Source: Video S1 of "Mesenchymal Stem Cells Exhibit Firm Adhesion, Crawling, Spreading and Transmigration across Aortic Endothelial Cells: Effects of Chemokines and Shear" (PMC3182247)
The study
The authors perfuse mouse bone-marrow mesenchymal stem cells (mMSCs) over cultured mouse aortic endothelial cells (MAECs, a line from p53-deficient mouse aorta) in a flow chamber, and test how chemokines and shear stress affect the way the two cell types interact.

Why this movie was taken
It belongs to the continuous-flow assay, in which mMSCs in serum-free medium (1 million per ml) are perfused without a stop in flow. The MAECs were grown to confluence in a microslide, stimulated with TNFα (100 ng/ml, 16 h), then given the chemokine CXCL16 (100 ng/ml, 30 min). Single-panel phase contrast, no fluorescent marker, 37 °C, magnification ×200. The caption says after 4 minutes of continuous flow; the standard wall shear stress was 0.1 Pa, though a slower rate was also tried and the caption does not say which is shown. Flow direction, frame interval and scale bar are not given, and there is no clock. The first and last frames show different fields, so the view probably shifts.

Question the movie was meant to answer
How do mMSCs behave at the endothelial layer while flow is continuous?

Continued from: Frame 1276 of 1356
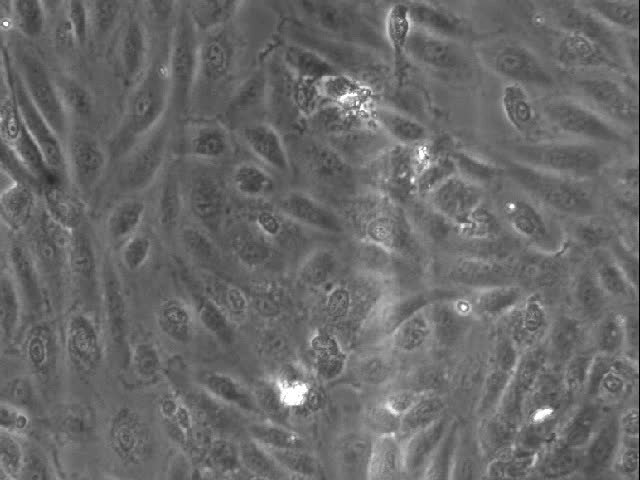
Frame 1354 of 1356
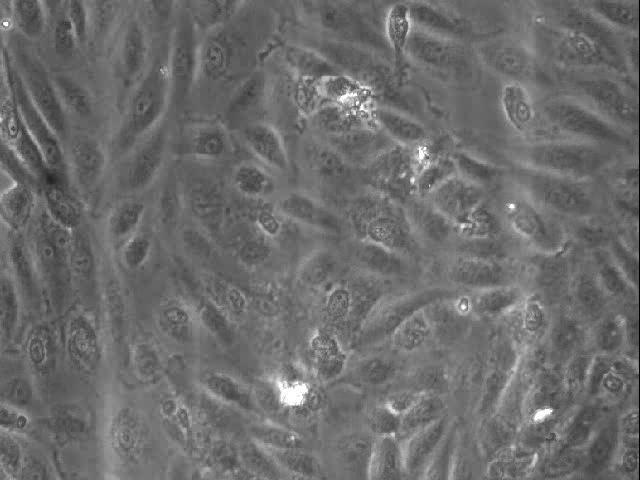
The endothelium captures no suspended cells, presumably mMSCs, through to the end of the movie. The band beside the arched MAEC clears to show that cell intact and nothing newly bound. Others then cross at several places, and each fades without leaving a round or creeping cell; a faint one lies over the flat MAECs next to the spindle-shaped bundle now. Supply therefore continues, but lasting arrest and sustained rolling are absent wherever adhesion could be judged.

Probably too few cells touch the wall, or those that do form too few fast bonds for CXCL16 to stabilise through integrins. In other work, human MSCs also barely interacted with TNFα-treated lung microvascular endothelium at 0.05–1 Pa, yet some held on after settling without flow (PMC7933415), whereas on TNFα-treated umbilical vein endothelium they did slow and arrest (PMC11762871). Pausing the flow here could separate poor contact from slow bonding. This movie alone cannot show whether CXCL16 or the shear level matters.

The small ring stays attached but turns, its long axis now lying along the flow, as a loosely tethered fragment might. The ragged clump, smooth oval and tailed cell remain attached but unidentified, and the MAEC sheet stays joined.

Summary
The MAEC sheet models an inflamed vessel wall. In other work, TNFα induces endothelial selectins, VCAM-1 and ICAM-1, and surface-bound chemokine can strengthen integrin binding. A cell in the stream must first touch the wall and form fast bonds before drag removes it.

With no clock, I give times as frame numbers; the caption puts the movie after 4 minutes of flow. The suspended cells, presumably mMSCs, passed as blurred tracks along one axis over four patches that share no recognisable cells: frames 1 to about 292, 319 to about 619, 637 to about 982, and 1006 to 1354. Around frames 625–637, separate rounded cells, similar in size to the attached mMSCs in the study's other movies, made tracks of unequal length, as expected of different speeds at different heights. No passing cell visibly stayed or rolled. The endothelium remained joined and kept its shape. Most bright attached bodies held firm; one granular body broke into pieces (820–967), and one small ring gained a bright centre and turned in place (1021–1354). Losses of the sheet near frames 304, 625 and 991 were field or focus changes.

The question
Under continuous flow, the mMSCs appear to be carried past the TNFα- and CXCL16-treated endothelium without lasting arrest or sustained rolling. The movie answers this partly. In all four settled patches tracks come and go, and no cell-sized body persists across three successive pictures or remains as a new round cell; the wall is sharpest in 750–982 and 1009–1354. The moves around 304, 625 and 991 cannot be judged. Very brief tethers could be missed, the moving cells are unlabelled, and bodies already attached could include bound mMSCs. The picture changes only about every third frame and the exposure is unknown, so track length does not give cell height; some cells probably passed close to the wall and others far above it. With no control or stated shear rate, the movie cannot separate poor wall contact from weak bonding, or show what CXCL16 contributes. The study's companion movies, in which cells settled without flow first, show bright mMSCs still attached under flow, so contact time is a plausible limit. Other work disagrees on capture from flow: scarce on lung microvascular endothelium (PMC7933415), present on umbilical vein endothelium (PMC11762871).

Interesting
1. One MAEC held a bar-like chromosome plate for as long as its patch stayed in view, and another held clumped chromatin. The layer may still divide at confluence under TNFα, perhaps helped by p53 loss, or the cells may be stalled. I am fairly confident of the plate, less of its cause. Hour-long imaging with a histone label, with and without TNFα and in p53-normal cells, would tell.

2. Granular, fragmenting bodies and retracted MAECs lie within an otherwise joined sheet (820–982, 1021–1354). They could reflect TNFα-induced death, crowding or culture stress. I am moderately sure some are dying, but the ragged clump is also the size of an attached mMSC. In other work MSCs bind better to apoptotic endothelial cells (PMC3771880), yet no passing cell was caught here. Annexin V, caspase-3 and a prelabelled mMSC population would separate dying MAECs from bound mMSCs, and show whether damage sites attract cells.

3. Many passing cells gave wide, soft bands, suggesting transport far from the wall, while others gave crisp, cell-wide tracks. In simulated blood flow, red cells push leukocytes toward the wall (PMC4208634); this is presumably missing in serum-free medium. It is a possible limit on capture. Adding red cells and tracking labelled mMSCs by height, with a known short exposure, would test it.

